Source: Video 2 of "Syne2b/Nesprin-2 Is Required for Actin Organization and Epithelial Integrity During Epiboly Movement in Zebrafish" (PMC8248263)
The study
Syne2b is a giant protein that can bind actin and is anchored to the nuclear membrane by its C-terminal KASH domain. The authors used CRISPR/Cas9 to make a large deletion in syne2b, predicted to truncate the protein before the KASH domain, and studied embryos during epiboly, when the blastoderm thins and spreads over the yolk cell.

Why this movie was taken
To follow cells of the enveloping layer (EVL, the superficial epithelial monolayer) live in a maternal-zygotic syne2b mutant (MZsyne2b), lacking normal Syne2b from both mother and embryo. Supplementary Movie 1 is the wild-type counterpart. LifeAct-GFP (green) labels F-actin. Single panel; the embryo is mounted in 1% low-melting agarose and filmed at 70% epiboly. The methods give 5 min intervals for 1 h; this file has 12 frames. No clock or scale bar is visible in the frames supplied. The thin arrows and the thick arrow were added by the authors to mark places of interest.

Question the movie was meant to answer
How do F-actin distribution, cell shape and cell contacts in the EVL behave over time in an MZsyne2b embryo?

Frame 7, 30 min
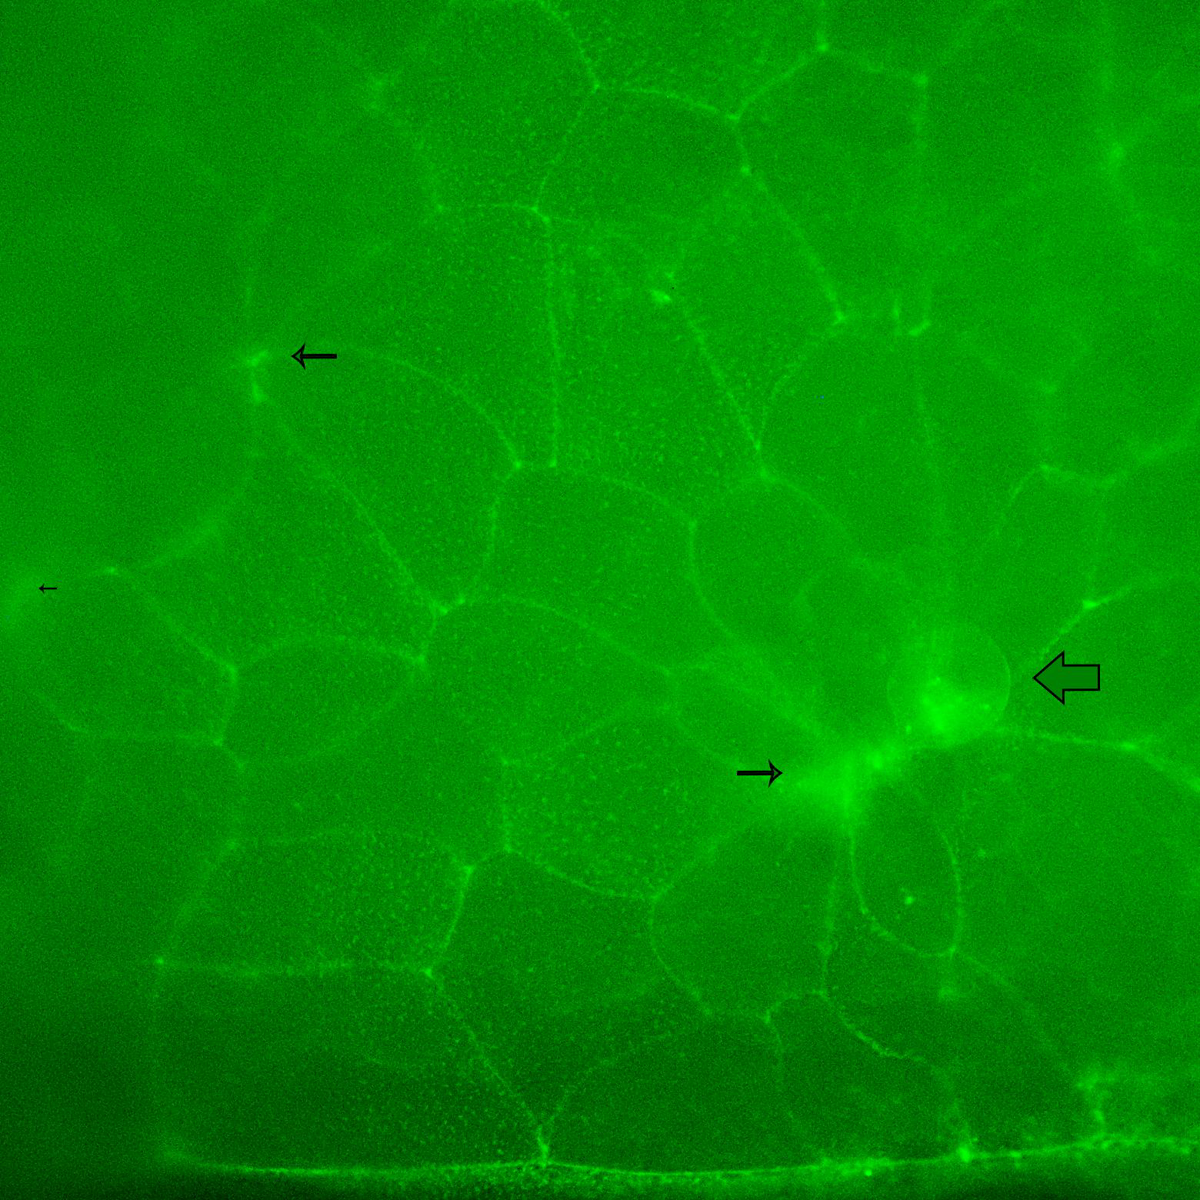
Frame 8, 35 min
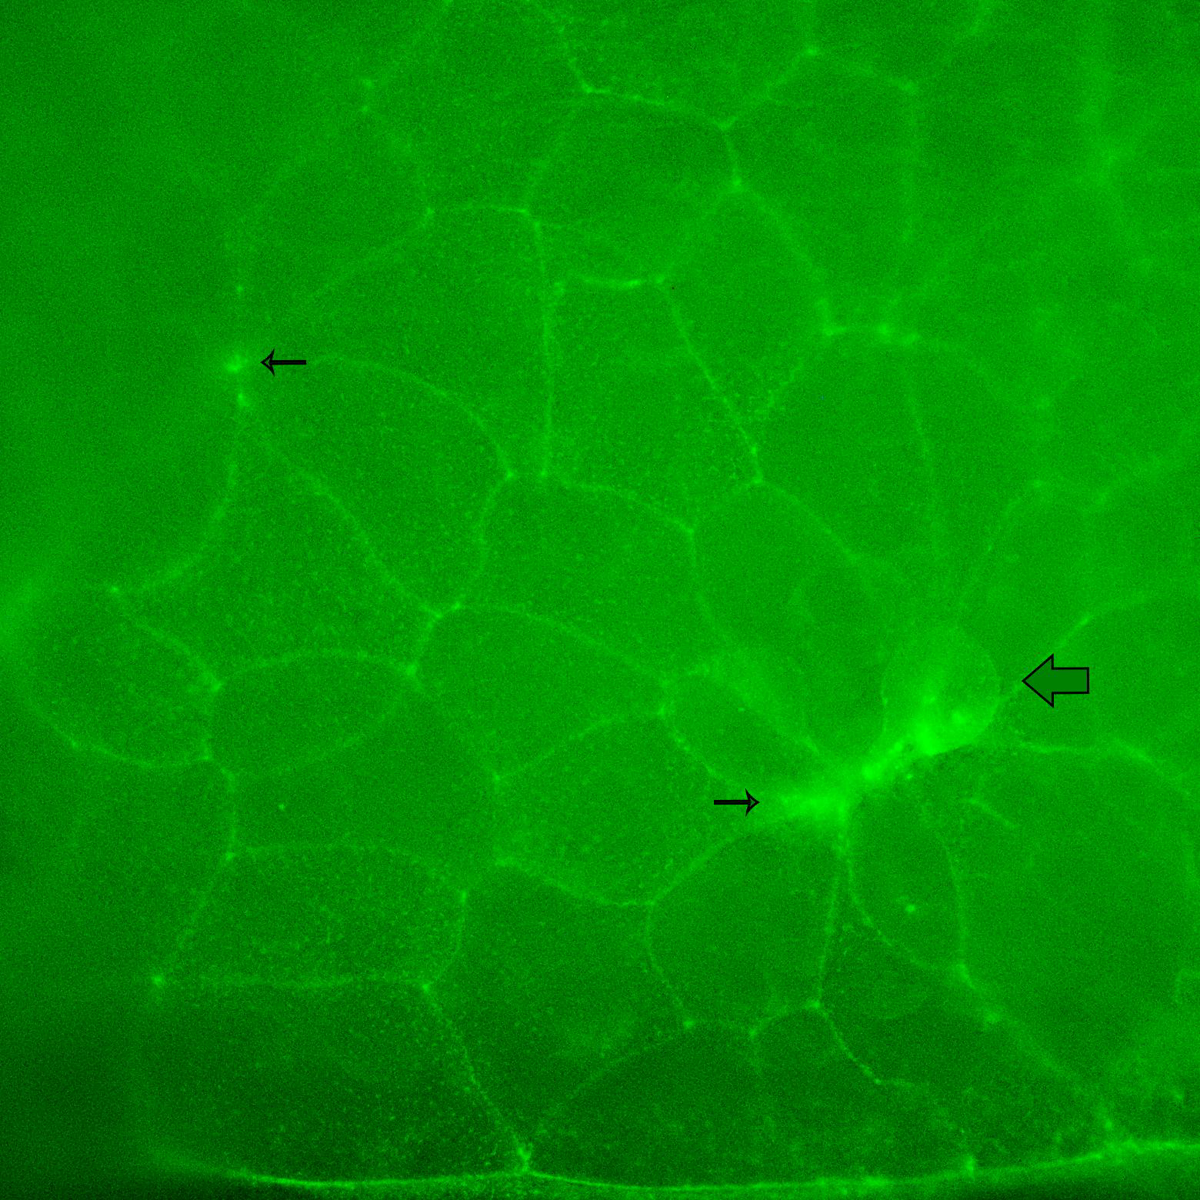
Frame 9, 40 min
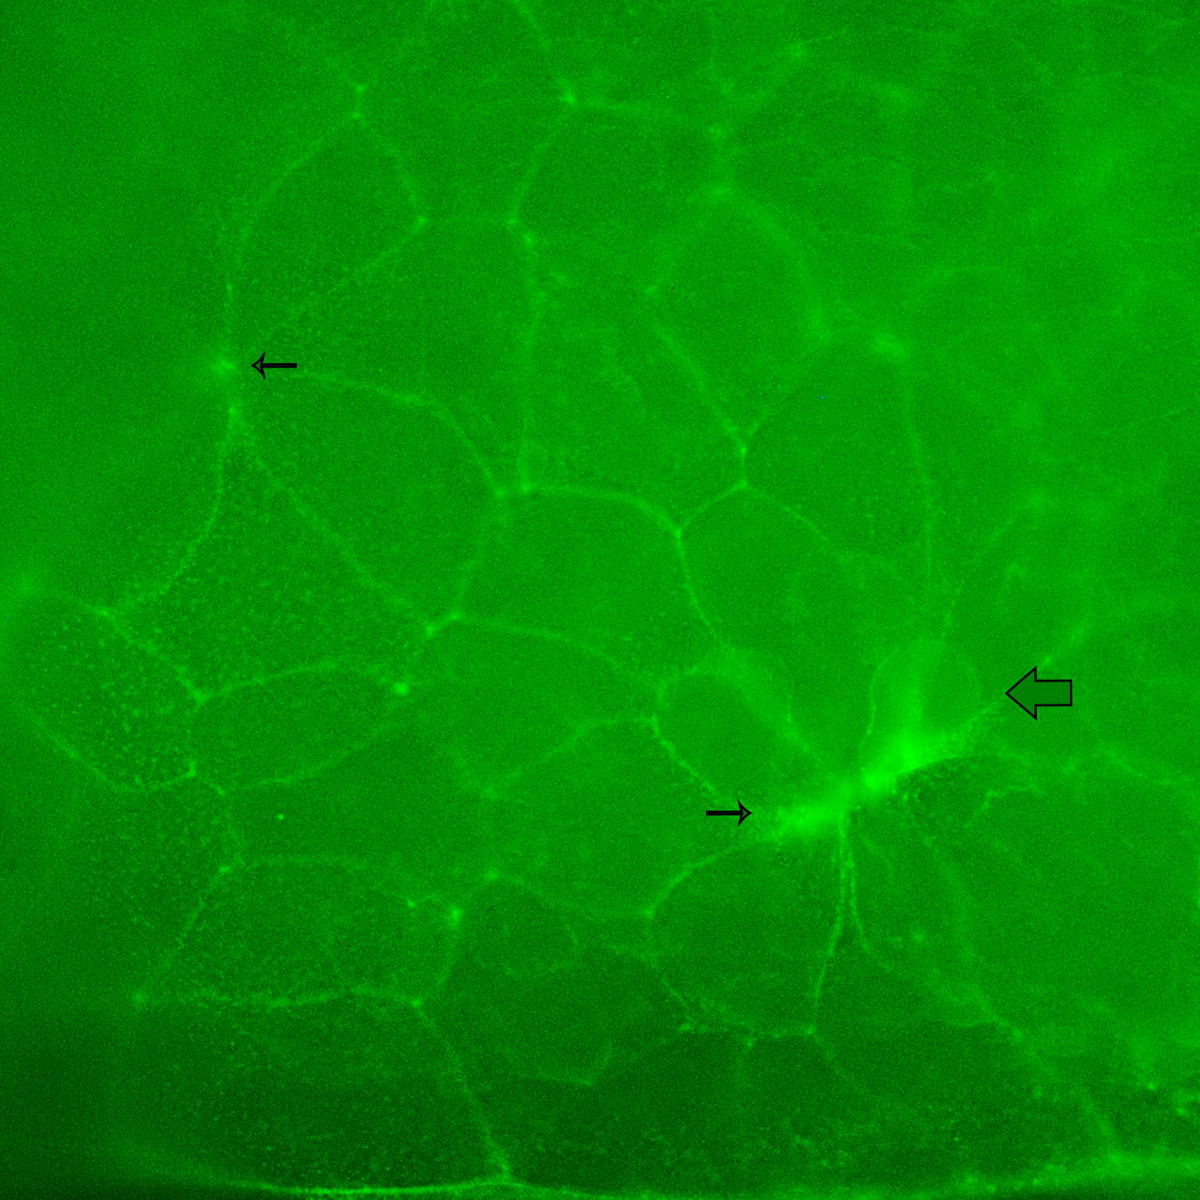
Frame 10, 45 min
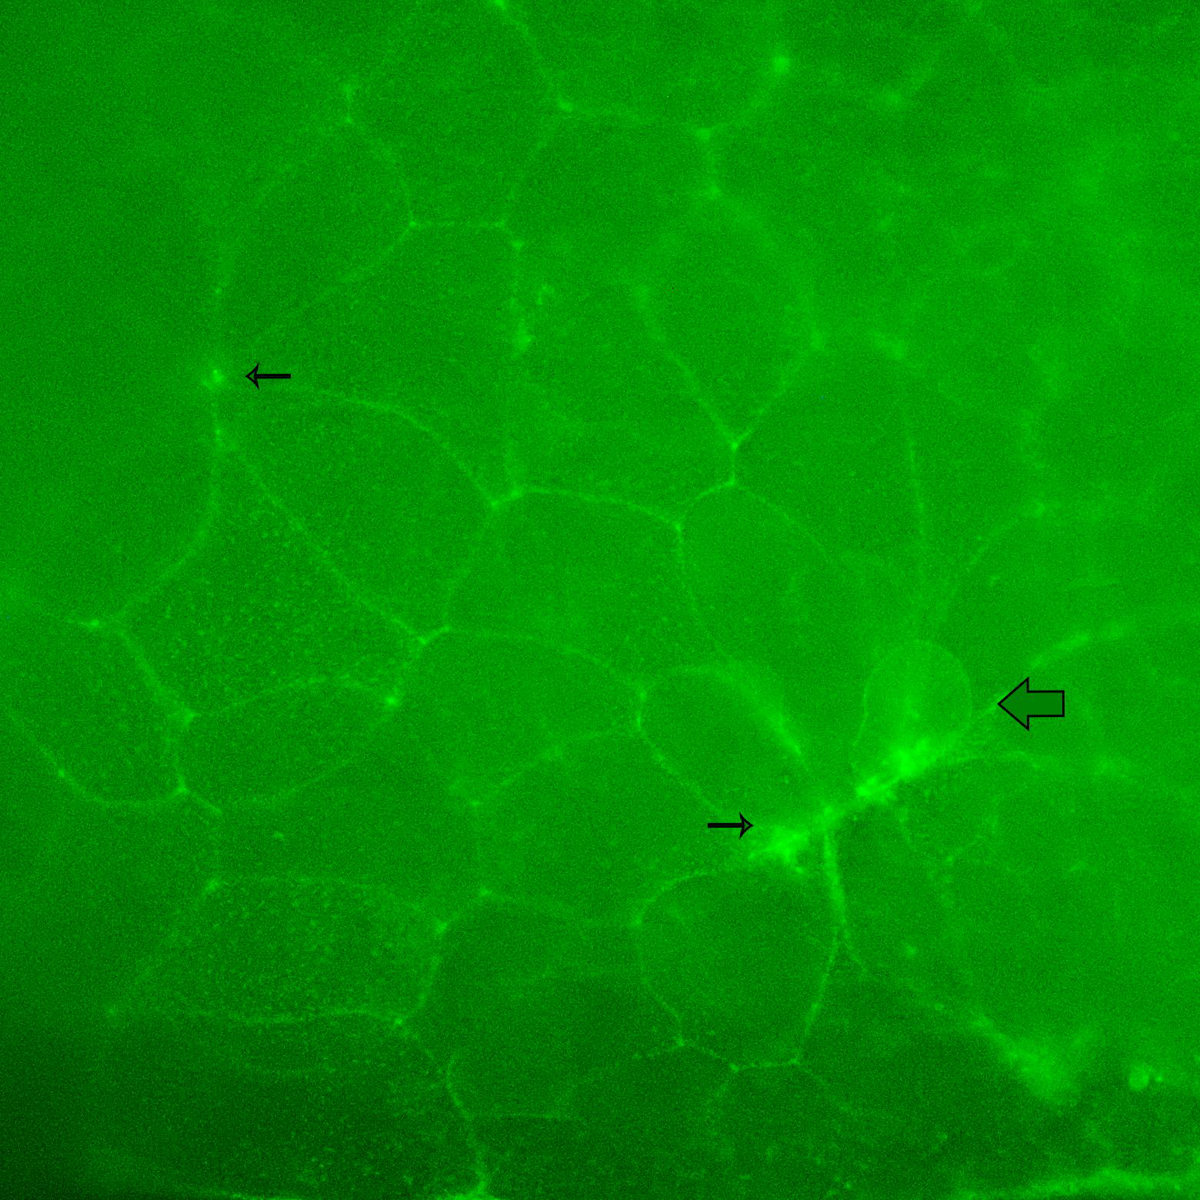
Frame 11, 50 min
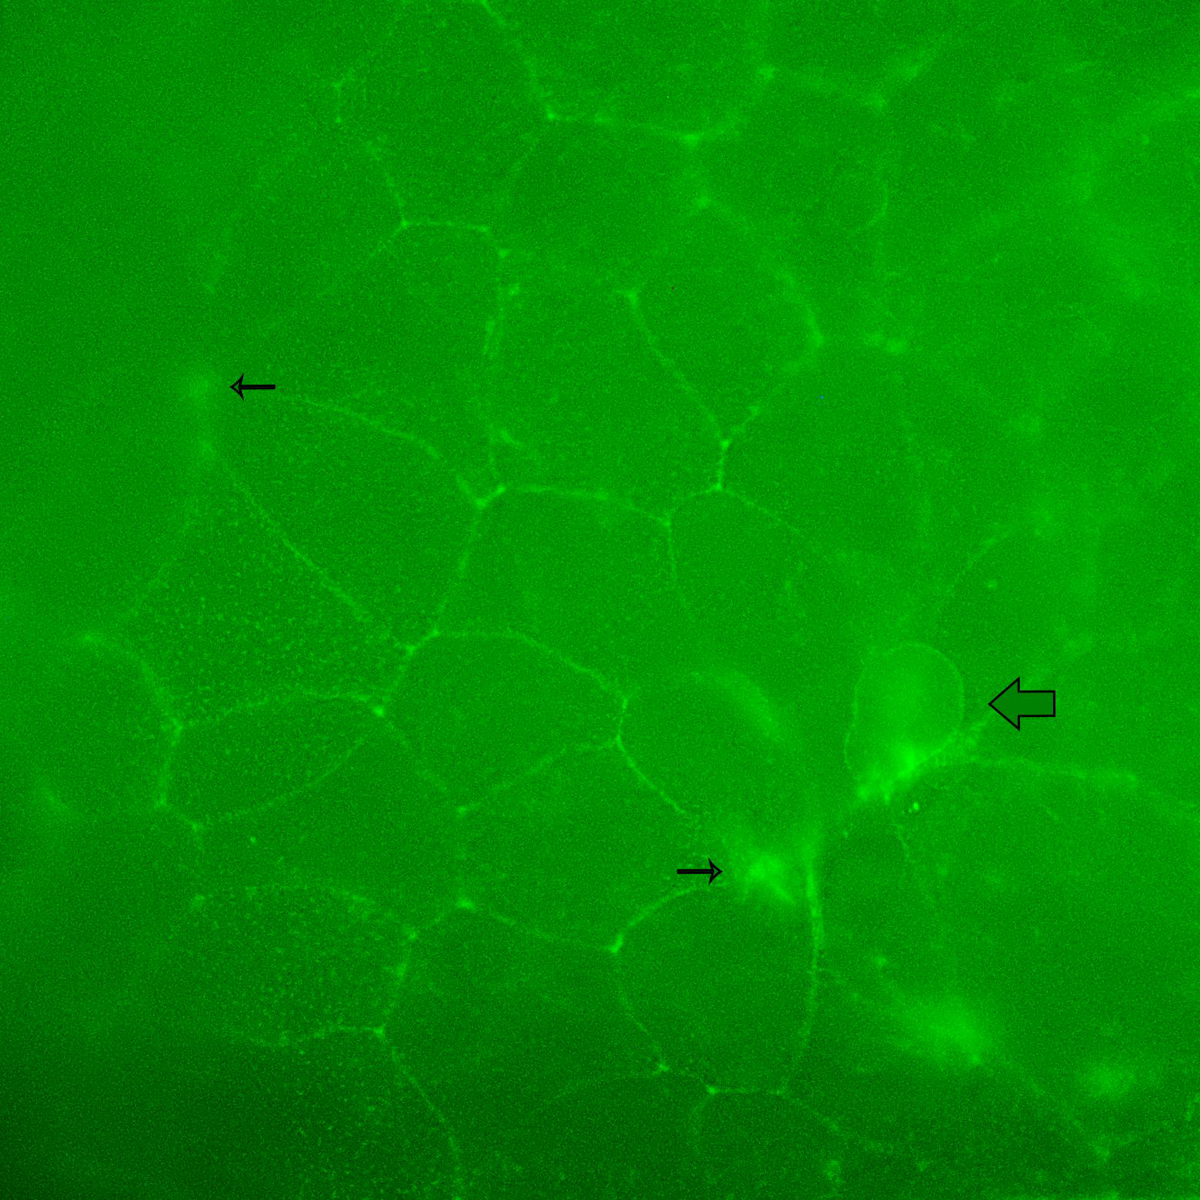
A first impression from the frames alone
A compact actin cluster is drawn out into a two-ended seam without visibly breaking. Seen: a neck at 30 min becomes a thick bar at 40 min, breaks into clumps at 45 min, fades to traces at 50 min, and is a thin continuous junction at 55 min. The two ends separate by about half after 40 min. The main focus moves with marginal-side vertices and the patch barely moves. Inference: a stiff contractile site holds, then yields to vegetal pull and leaves an ordinary-looking junction. It could also be a resolving rosette or the healing seam left by an earlier cell loss. The late onset may mark a yield point.

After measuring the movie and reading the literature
Mutant actin knot splits and opens, once
In one fish embryo lacking normal nesprin-2, one of three marked actin knots in the outer skin layer splits into two clumps that move apart over 15 minutes, with a faint line between them that may be a new cell border.

One event in one embryo is described here, and the test of whether the line between the two actin clumps is unbroken did not come out in its favour.

In this MZsyne2b embryo, enveloping-layer cells point tapered ends at an actin-rich site, the pinwheel the authors show in fixed embryos. The first reader saw a compact cluster drawn out into a seam. The late separation is real; much of the rest needs correcting.

Early on the site is out of focus and sharpens from frame 7, while a reference region stays steady. The change from cloud to bar is therefore largely optical. Two foci can already be told apart from frame 2-3. From 10 to 40 min they stay 116-134 px apart, then reach 195 px by 55 min, a rise of 61%. Elsewhere in the same frames only 1 of 943 comparable point pairs stretched as much, and none of 238 at similar orientation. Passive stretch does not explain it.

Much of the lengthening lies in a stretch that goes from 19 to 78 px; placement error does not remove the change. Meanwhile the upper cell's pointed end becomes a broad edge, and two junctions below come together into one thick line. That is what partial opening of a rosette would look like.

The line left between the clumps is faint. A simple contrast measure put it level with ordinary junctions, but a stricter path test put it below two ordinary junctions and within the range of random paths. A thin line is visible by eye in frame 12. So "without visibly breaking" holds only in that no widening gap is seen. Whether the border is new, old and uncovered, or incomplete is untested, since the plaque hid the site and there is no junction marker or z-stack.

Of three arrowed plaques, one splits; one stays a single knot and one blurs and leaves view. The wild-type movie has no such plaque by eye, so it cannot tell whether opening is special to the mutant. A yield point is not supported: vegetal-side tissue already moves faster before the opening. Force and contractility were not measured.

The source paper reports plaques, rosettes and detachment, and proposes disintegration at such sites; I found no description of one opening. The nearest known result is rosette resolution by new junctions at the yolk margin of the same tissue, slowed in rab25b mutants. What is left as new is one possible case at a submarginal actin plaque.

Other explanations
1. Unmasking of an already existing junction as plaque actin withdraws, about 25%. For: plaque hid the segment; the line is faint. Against: the upper cell's end also widens and the foci separate far more than tissue.
2. A local separation or thinning with incomplete contact, about 15%. For: weak, possibly interrupted line; the authors mark cell detachment here. Against: no widening dark gap seen; a thin line is visible in frame 12.
3. Stiff site reaching a yield point (first reader), about 10%. For: distance flat for 30 min, then rises. Against: the faster vegetal-side motion is present before opening (vertical step in the middle column above/below the site: 4/14 px at frames 6-7 and 7-8; 2/15 at 9-10; 6/16 at 10-11). Stiffness and force not measured.
4. Tilt or refocus for frames 9-12, about 10%. For: site was out of plane earlier. Against: both ends carry fine detail while distance rises 121 to 195 px, although frame 11 is softer. It does explain much of the earlier cluster-to-bar look.
5. Seam healing after cell loss, about 10%. Against: no cell seen leaving in frames 7-12.
6. Torn cytokinetic bridge as in MZrab25 (PMC8034978), about 5%; many cells converge, but no membrane or midbody marker.
Apical constriction/delamination (PMC8460252) could have formed the knot but does not predict opening. These overlap, so they do not sum to 1.

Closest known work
PMC8034978 (Rab25, passages opened), nearest: in zebrafish EVL, multicellular vertices at the yolk margin resolve on average about 22 min after forming, by de novo junctions, and are slow or unresolved in MZrab25b. Same: tissue, kind of event. Differs: yolk-margin vertices, reduced cortical actin. Left as new: one possible opening at a submarginal actin plaque in a syne2b mutant, with actin left in clumps at both ends.
PMC8248263 (source, passages opened): same plaques and rosettes, no resolution described.
PMC4775222 (passages opened): Drosophila multicellular vertices resolve by new interfaces under local actomyosin tension; has force tests that are absent here.
PMC11500814 (passages opened): model of stalled higher-order vertices that resolve late; cites 15-40 min rosette persistence in Drosophila.
PMC8460252 (passages opened): EVL delamination leaving F-actin/ZO-1 attachments; possible origin only.
PMC13139408 (passages opened): EVL model with neighbour exchange during epiboly.

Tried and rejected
Against my reading: best-path continuity puts the new line within the control range; the other two arrowed plaques do not split. The null is one-movie: in wild type 2 of 1126 pairs over frames 9-12 and 0 of 703 over frames 6-9 reach +61%; at similar orientation 1 of 271 and 0 of 160, and some may be tracking errors.
Rejected: yield-point timing; passive stretch; saturation or repeated frames. Discarded: bright-area wild type/mutant comparison, which counts ordinary junctions and the margin; one "ordinary junction" line that missed its junction (-3.0); foci distances in frames 1-2 because of blur. Coarse-blob peaks, wild type 28-40 and mutant 33-59, overlap. First displacement run gave no output, rerun at half size.

